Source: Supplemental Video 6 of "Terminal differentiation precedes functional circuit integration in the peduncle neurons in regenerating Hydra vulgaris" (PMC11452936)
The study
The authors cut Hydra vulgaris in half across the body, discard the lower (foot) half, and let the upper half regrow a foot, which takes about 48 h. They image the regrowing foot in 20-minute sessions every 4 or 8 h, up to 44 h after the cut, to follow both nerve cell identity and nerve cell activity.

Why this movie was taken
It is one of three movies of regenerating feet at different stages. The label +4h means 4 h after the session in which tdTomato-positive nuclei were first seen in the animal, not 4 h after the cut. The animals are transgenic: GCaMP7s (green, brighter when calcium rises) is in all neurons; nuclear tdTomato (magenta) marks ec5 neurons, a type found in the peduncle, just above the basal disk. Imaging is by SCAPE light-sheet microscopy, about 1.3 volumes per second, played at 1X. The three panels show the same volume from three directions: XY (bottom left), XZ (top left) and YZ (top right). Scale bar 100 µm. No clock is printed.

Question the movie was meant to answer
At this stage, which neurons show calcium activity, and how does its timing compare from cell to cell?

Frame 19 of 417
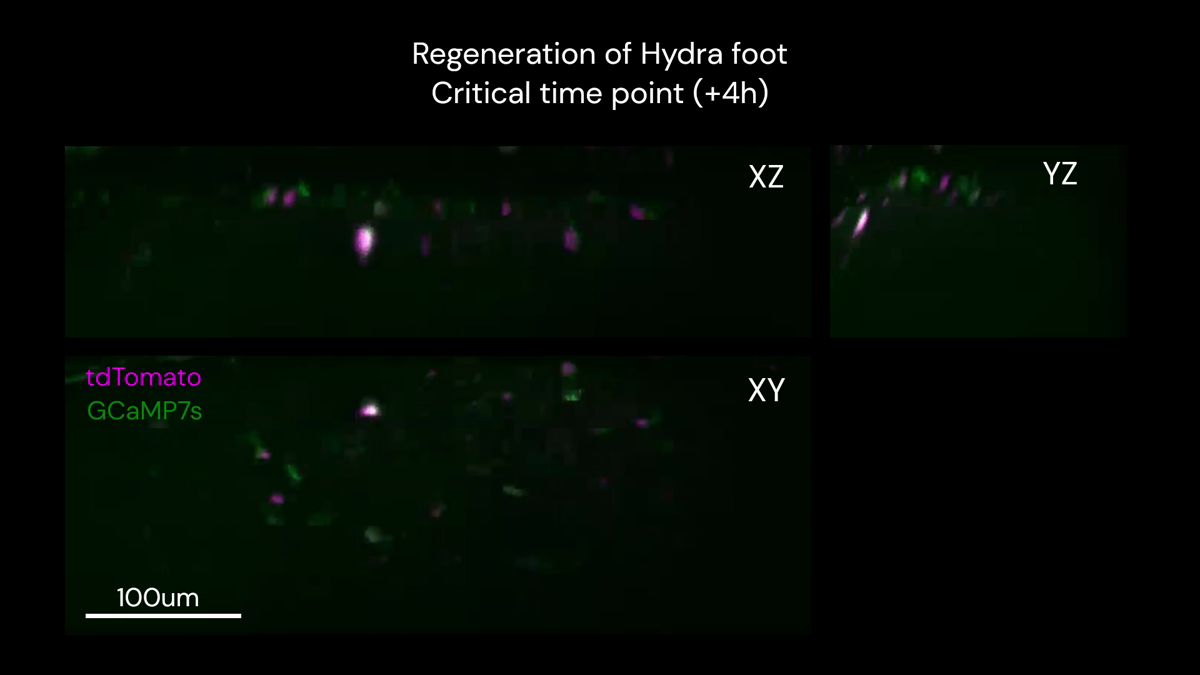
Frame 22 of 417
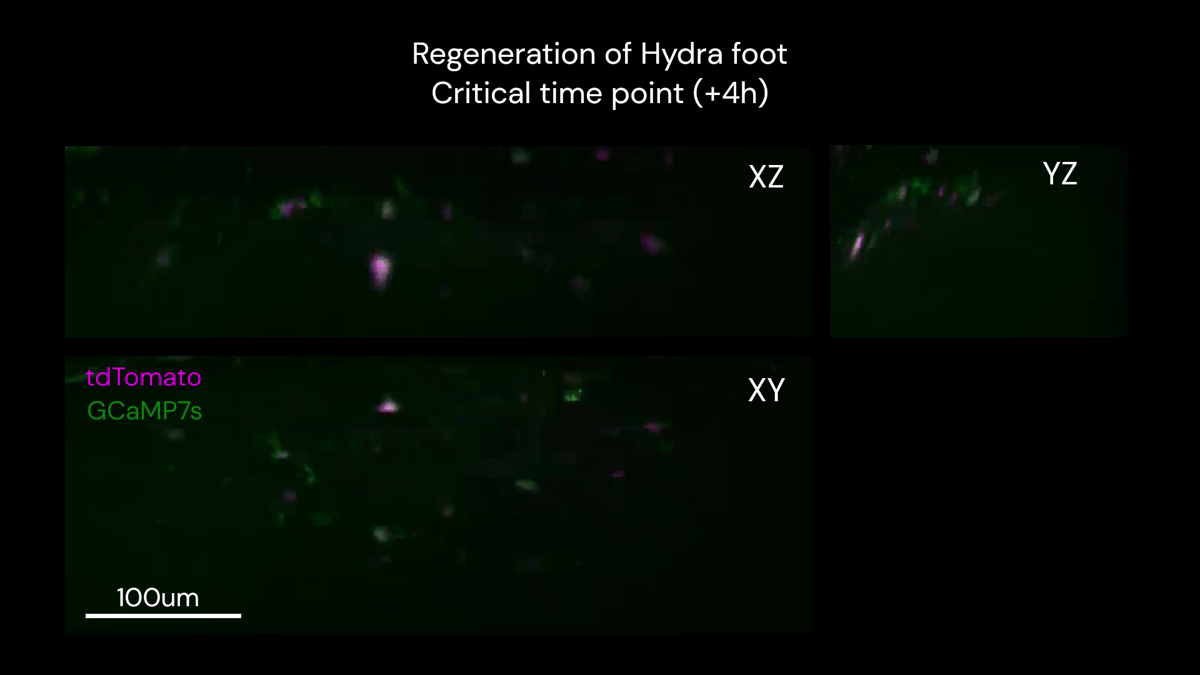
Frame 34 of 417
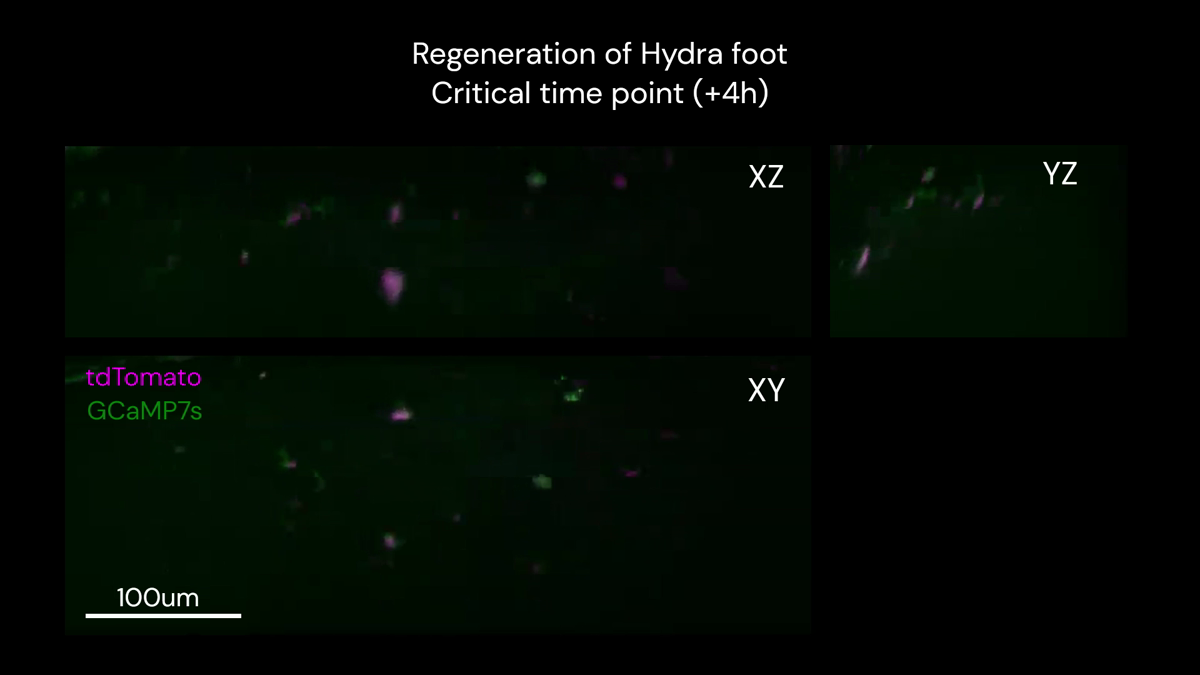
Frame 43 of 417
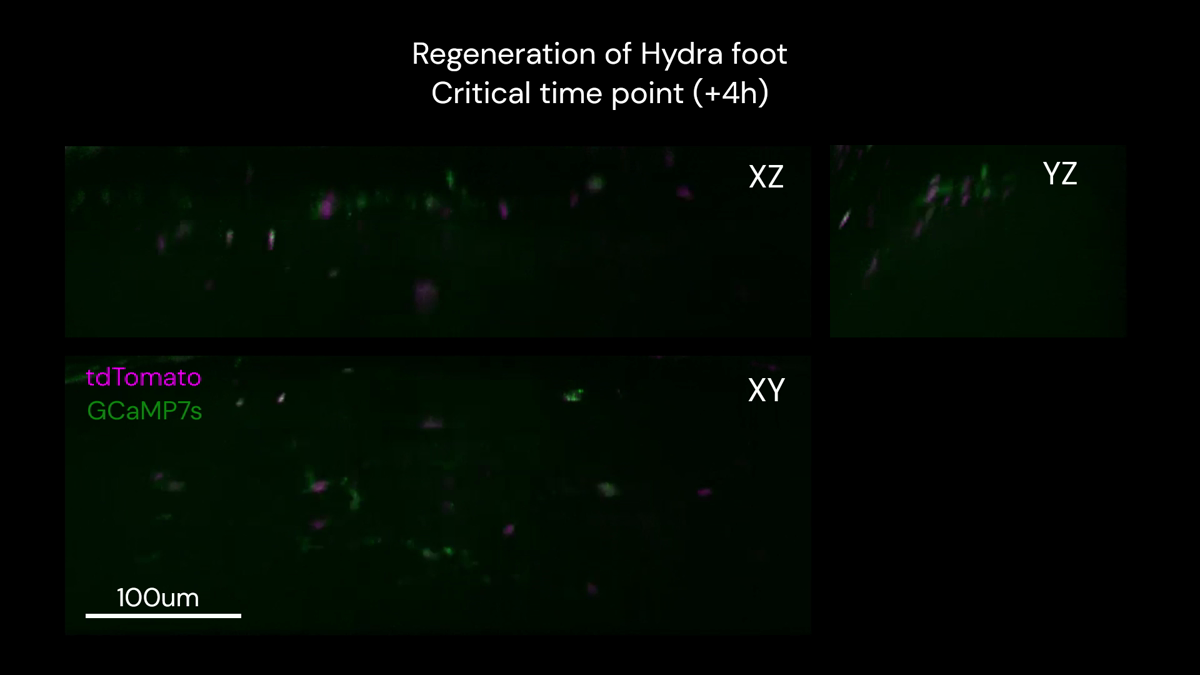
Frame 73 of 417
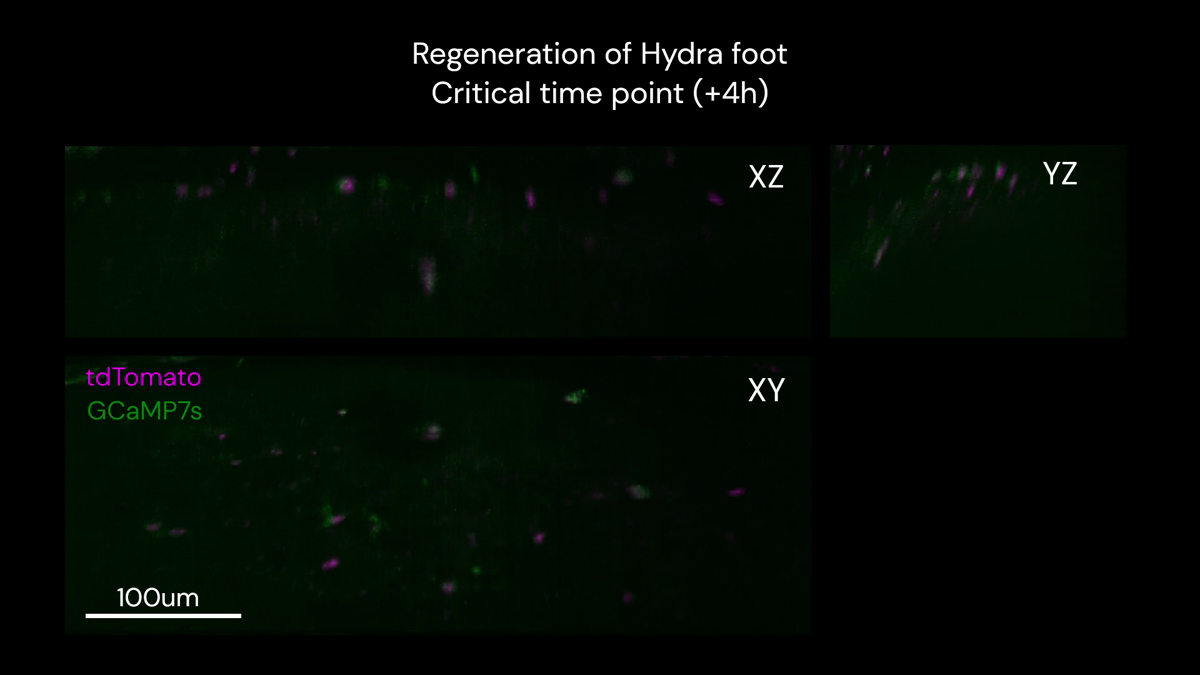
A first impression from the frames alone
One ec5 neuron stays silent through about fourteen events while its immediate neighbours fire. Frames: this nucleus stays mostly tdTomato at frames 43, 178, 196, 261, 308 and 319, when the upper ec5 cell, the process and the shallower ec5 cell brighten in GCaMP7s. It is shallow and lies close to responders, so depth alone is a poor explanation. Established: mature ec5 neurons belong to the contraction-burst circuit and fire together. Inference: ec5 identity may be switched on before a cell becomes excitable or coupled, so this could be a neuron caught between identity and circuit entry. Low indicator expression is the main rival. Another is that the curved process, which lies between the upper and lower nuclei, is really this cell's own cytoplasm or neurite.

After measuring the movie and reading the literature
The "silent" nerve cell brightens weakly with neighbours
A nerve cell in a regrowing Hydra foot that looked silent in still frames in fact brightens weakly at the same moments as a nearby cell of its type, in 9 of 11 events, so the movie gives no case of a cell that has its identity but stays silent.

The raw volumes and later sessions, which would settle this, are not available; everything here is one cell in one compressed projection movie.

Mature ec5 neurons of the Hydra peduncle fire together during contractions. The source paper shows that in a regrowing foot, ec5 identity appears hours before this synchrony. An ec5 cell that stayed silent while its neighbours fired would be caught between those two steps. The first reader proposed this for the lower nucleus of one cluster (L).

I tracked L through all 141 distinct volumes. The impression is partly right: L keeps the most magenta colour of six ec5 nuclei (green/red 0.18 against 0.34 to 0.57). But it is not silent. At 11 events picked only from another cell, M, nuclear green rose in 9 and shell green in 11, by 5.6 and 1.9 grey levels. No one of 5,000 random onset sets reached either mean. Two events carry much of this; without them the rise is 3.5, in 7 of 9 (p = 0.005). At frames 300-306 L turns visibly pink-white. Twelve discs beside L, a fixed object, printed text and keyframes without events show no such rise, and it survives correction for red bleed.

Some measurements go the other way. L failed in the nucleus at frames 195 and 375, its shell rise is tiny, and its correlation is 0.66 to 0.74 with three cells but 0.40 with its neighbour U and 0.15 with P1. The tracks of U and P1 are less certain. A second projection did not agree with the first. 

L looks like the dim end of a range. Its rise resembles those of P1 and M2 (4.7, 6.4), and its fold change, 2.4, lies within 1.5 to 4.0 in the others, though the display offset limits that figure. Resting green is near the bleed floor. In the uninjured foot, 26% of 27 ec5 nuclei in one burst frame are also at or below a third of the maximum. Mature ec5 cells are already reported to fire at the same time with high or low intensity (PMC8144215).

Fig. 3d appears to be this session rotated; L is present but uncircled and its trace is not plotted.

Seen: weak brightening in step with M. Untested: why it is dim, and whether it is coupled. Low indicator, a smaller calcium rise in a young cell and an overlying neurite remain open; only the second would be of interest. I score it low.

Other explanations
1. Truly silent ec5 neuron between identity and excitability or coupling (first reader). About 4%, and only if the rise is not L's own. Against: rise in 9 of 11 (nucleus) and 11 of 11 (shell) events, the reader's own refuting sign, though in projection and not in raw volumes.

2. Active in step but immature, with a smaller or less reliable calcium rise. About 8% as the main cause. For: weak shell rise, 2 failed events, stage only 4 h after ec5 cells appear. Against: fold change within the range of other cells; dim nuclei in the uninjured foot. Needs raw data and later sessions.

3. The rise belongs to a neurite or haze of another cell lying over L. About 6%. For: maximum projection; the shell rise is very small. A YZ reading rose in 10 of 10 usable events, but cells at similar y overlap there and that trace did not correlate with the XY trace (r = -0.1, spoiled at the end by overlay text), so it gives no real support. Against: difference image centred on L, discs 24 px away flat, signal stays with L as tissue shifts.

4. Compression or red bleed. About 2%. Against: bleed-corrected mean 6.0, keyframes alone give falls, red falls on average.

5. The curved process belongs to L. Not resolved. It lies beside U and moves with U; no continuity to L is visible.

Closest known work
PMC8144215 (passages opened): nearest. In mature Hydra, ec5 neurons fire at the same time with high or low intensity, "synchronously but differentially". Same: a low-intensity ec5 cell in step with others. Differs: uninjured animal, ec5-specific GCaMP6s. Left as new: only that one dim cell of this kind is seen at the +4 h stage of regeneration, which is expected.

PMC11452936 (source, opened): identity before synchrony at population level; no single-cell laggard described.

PMC10942621 (passages opened): new neurons join the net by lateral addition; most young cells with short neurites on day 1 were not yet associated. Fixed tissue, no activity.

PMC10907378 (passages opened): dual-labelled Hydra tracking; passages read describe no silent ec5 cell.

PMC3882753 (search result only): innexin-2 gap junctions in these neurons.

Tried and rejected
The first tracker locked L onto U; the second failed at contraction jumps because seeds were put in the wrong volume; fixed in a check. The U track slipped in frames 99-318 and was rebuilt in a check, so U and P1 values are less certain than L and M. The first onset list was made by eye, could have favoured L and gave 4.7 with negative values at 4 of 12 onsets; it was replaced by onsets from M alone. A first uninjured count included label text and was redone with text masked. The YZ trace disagreed with the XY trace (r = -0.1) and is not used as evidence. Added on review: bleed correction, leaving out the two largest events, keyframe tests, per-disc controls and pairwise correlations.

